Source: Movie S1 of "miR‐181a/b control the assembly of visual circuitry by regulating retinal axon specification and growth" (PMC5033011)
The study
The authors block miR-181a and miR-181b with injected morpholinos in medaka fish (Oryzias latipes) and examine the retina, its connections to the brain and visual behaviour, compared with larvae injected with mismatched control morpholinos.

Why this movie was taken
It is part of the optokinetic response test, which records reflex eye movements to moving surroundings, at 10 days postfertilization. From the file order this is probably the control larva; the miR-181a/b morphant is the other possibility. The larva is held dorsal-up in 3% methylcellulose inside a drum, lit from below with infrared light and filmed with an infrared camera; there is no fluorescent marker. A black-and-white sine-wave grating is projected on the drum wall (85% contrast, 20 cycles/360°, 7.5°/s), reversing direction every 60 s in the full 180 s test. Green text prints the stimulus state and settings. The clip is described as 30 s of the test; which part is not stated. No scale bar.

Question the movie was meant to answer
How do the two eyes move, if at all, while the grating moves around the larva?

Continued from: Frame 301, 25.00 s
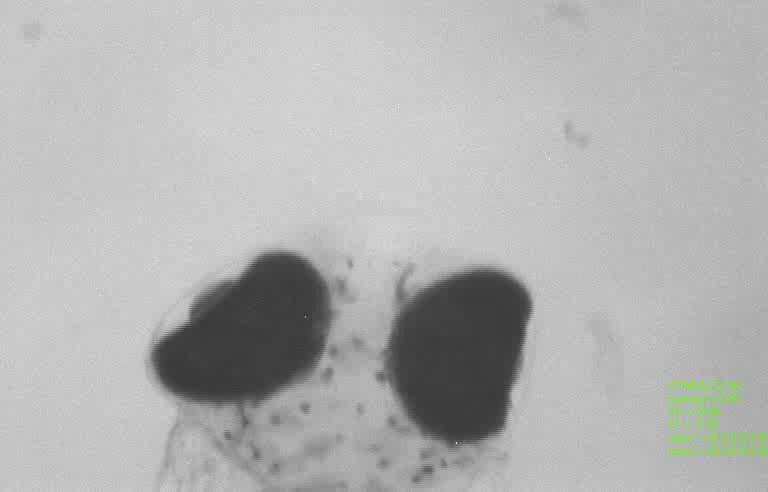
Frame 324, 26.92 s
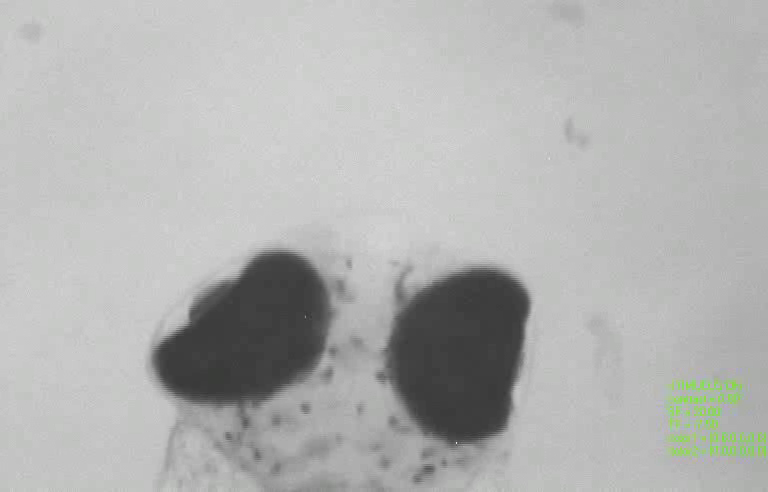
The larva's eyes go on slipping slowly toward the centre, with no following and no visible reset over another 1.9 s. The left eye turns about 1° away from the snout and the right about 1.5° toward it, measured against the skull, though both are still far off-centre. The head turns back by about half a degree.

Following has now been absent for about seven seconds. If the grating has kept moving at 7.5°/s, roughly 50° of pattern, nearly three of its 18° cycles, has slipped across each retina without compensation. Because earlier cycles tracked at close to this speed, speed alone is unlikely to explain the lapse; habituation, low arousal or weak drive at this eccentric position remain possible.

No clear reset has appeared for about 12 s, although resets came about once a second while slow phases were brisk. This suggests that quick phases depend partly on ongoing slow-phase movement, not eye position alone. A slowly leaking tonic signal probably accounts for the present hold and slip.

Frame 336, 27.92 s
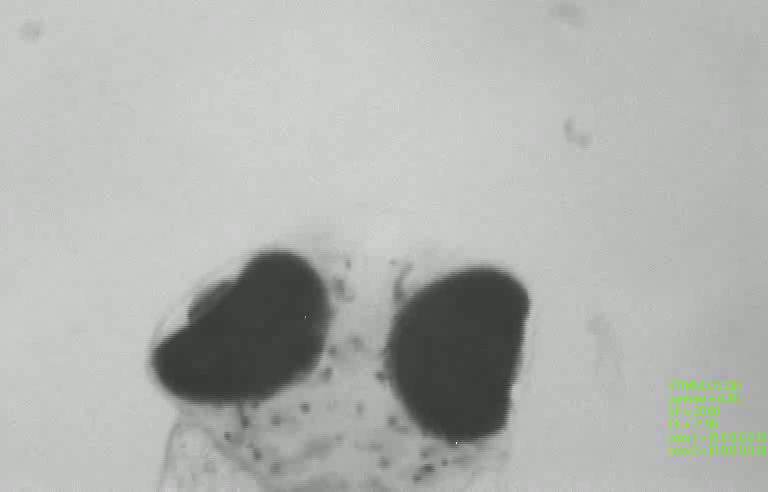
The larva keeps both eyes nearly still off-centre for another second, with no following and no reset. The left eye stays turned well toward the snout and the right well away from it, neither changing by more than about 0.5° against the skull, so the slow slip toward the centre pauses. The right eye's outer rim is faintly combed at 27.92 s, but its angle does not change, so there is no saccade here.

The stall has now lasted about eight seconds, during which the eyes have come back by about 4° from roughly 21–26° off their opening, mirror-symmetric angles. If those angles are near rest, the slip has a time constant of very roughly 35–55 s. In larval zebrafish in the dark, drift after saccades has time constants of about 2–4 s (PMC5050213). This favours weak visual input still topping up tonic firing to the left medial and right lateral recti, since the overlay reads stimulus on. Without a period in darkness, an unusually stable integrator remains possible.

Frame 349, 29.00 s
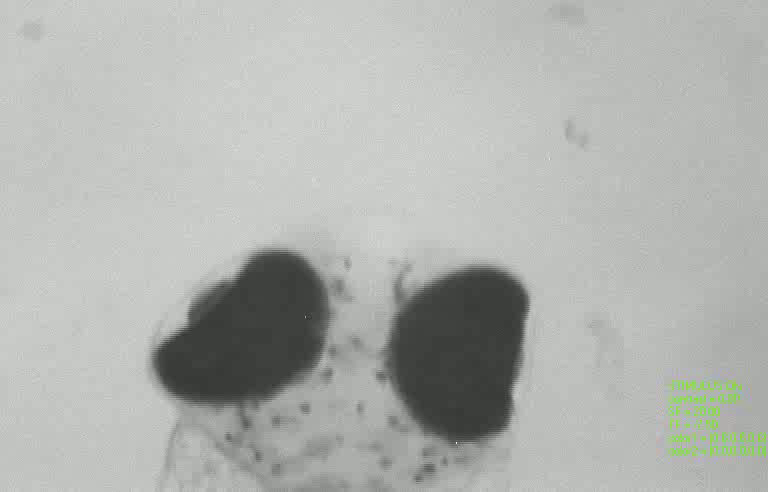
The larva's eyes slip a little further toward the centre over another 1.1 s, with no slow following and no reset. The left eye turns about 1° away from the snout and the right about 1° toward it, against a skull that itself turns back by less than half a degree. Both eyes remain well off-centre.

If the grating is still moving at 7.5°/s, another 8° has slipped by, bringing the stall to about nine seconds. Mechanical sticking in the methylcellulose is an unlikely cause, because these eyes moved at up to about 200°/s in earlier saccades and are still drifting. Waning tonic firing to the left medial and right lateral recti more likely sets the position while slow-phase drive has lapsed. Stationary contours in the larva's view, if present, could also oppose following.

Early paired tracking and resets show that the visual-to-motor pathway can work. The lapse by itself does not establish whether the larva is control or morphant.

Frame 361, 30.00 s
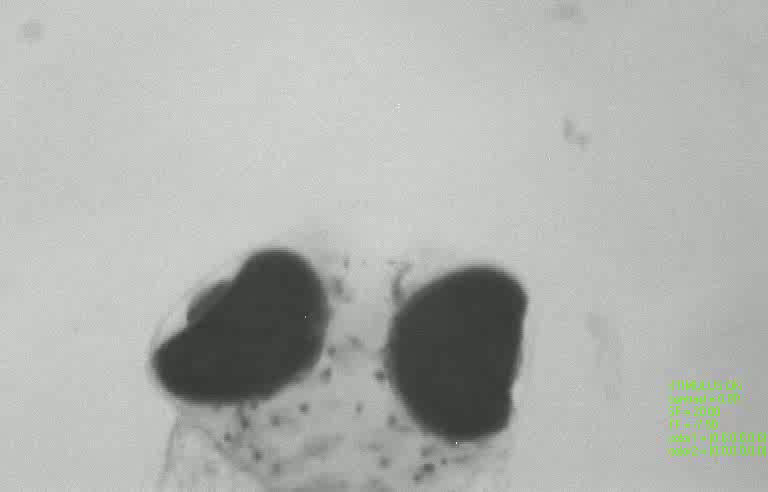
The larva ends the clip with both eyes still off-centre and slipping slowly toward the middle, showing no slow following and no reset in the final second. Each turns by a little under 1° against the skull, the left away from the snout and the right toward it. The eyes and the skull's pigment cells also shift together very slightly toward the larva's left, which is a tiny head or image movement rather than eye-muscle output.

The stall has lasted about ten seconds, in which each eye has given back 5–6°, probably as tonic firing to the left medial and right lateral recti leaks away. The overlay still reads stimulus on at −7.5.

Over the clip, both eyes tracked together near grating speed, reset with large saccades at first and then, after the reversal, with frequent small ones, and finally stopped following. The paper's other clip, probably the control, keeps beating to its end with large resets about every 3 s. That contrast fits a morphant with altered saccades, as the paper's caption for the morphant movie says, but one larva cannot separate the knockdown from habituation or low arousal.

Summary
The optokinetic reflex steadies vision. The retina senses the moving surround; in fish generally, the pretectum and brainstem then drive the extraocular muscles to turn both eyes with it, and fast saccades restore room to follow.

This larva turned both eyes together at about 6–8°/s (0–2.33 s and about 3.4–5.67 s), with the left eye moving away from the snout and the right toward it. Resets of about 20° and 10° came at 2.42 and 5.75 s. The overlay's value changed sign near 6.1 s, and following reversed about 0.4 s later, turning the eyes 21–24° by 9.42 s.

From 9.50 to 14.58 s the larva kept following in short strokes, broken by frequent small resets of roughly 4–9°. Following slowed from about 15 s and had stalled by about 20 s. The snout turned the same way as the eyes in two episodes, about 9° in all by 19.75 s. From 20 to 30 s there was no following and no reset, and both eyes slipped 5–6° back toward the centre, probably as tonic motor firing leaked.

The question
The movie answers clearly for eye movement: both eyes rotate together, slowly with the presumed grating motion and quickly back. Frames from 0 to 5.75 s show two slow phases and two resets; 6.5–9.42 s shows reversed following; 9.50–14.58 s shows small resets in the opposite direction. The response is not sustained, as 20–30 s shows.

How well the eyes match the grating is answered only partly, because the grating is out of view and only the overlay reports it. The larva is probably the miR-181a/b morphant rather than the control: the paper's other clip carries the first file number, and that larva keeps beating after the reversal, with resets of roughly 13–20° about every 3 s to its end. The caption of the morphant movie points to altered saccades, which fits. One larva of each kind cannot show that the knockdown causes the difference.

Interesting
1. After the reversal, resets were frequent but small, so the eyes beat far to one side instead of returning to the centre. The pattern is clear; its cause is uncertain. Weak burst output, a shifted beating field or poor retinal motion signals could each produce it. Recording saccade size against starting eye position in many control and morphant larvae, and in darkness to remove visual input, would help separate these.

2. Resets vanished once following slowed: none was clear after 14.58 s despite eccentric eyes and continuing stimulus. Quick phases may depend on slow-phase velocity as well as eye position. Confidence is low to moderate. Varying grating speed and contrast, with rests to test habituation, would help.

3. During the last ten seconds the eyes slipped home at only about 0.5°/s, a time constant of very roughly 30–45 s, against about 2–4 s in larval zebrafish in the dark (PMC5050213). Residual visual drive or a stable integrator could explain it. Darkening the drum during the hold would tell.

4. The snout turned with gaze at about 9–10.7 s and 15.7–19.5 s. This could be a body-turning response to the surround or passive creep in methylcellulose. Confidence is low. Reversing the grating repeatedly while tracking head, trunk and eyes, with a stationary-grating control, would test it.

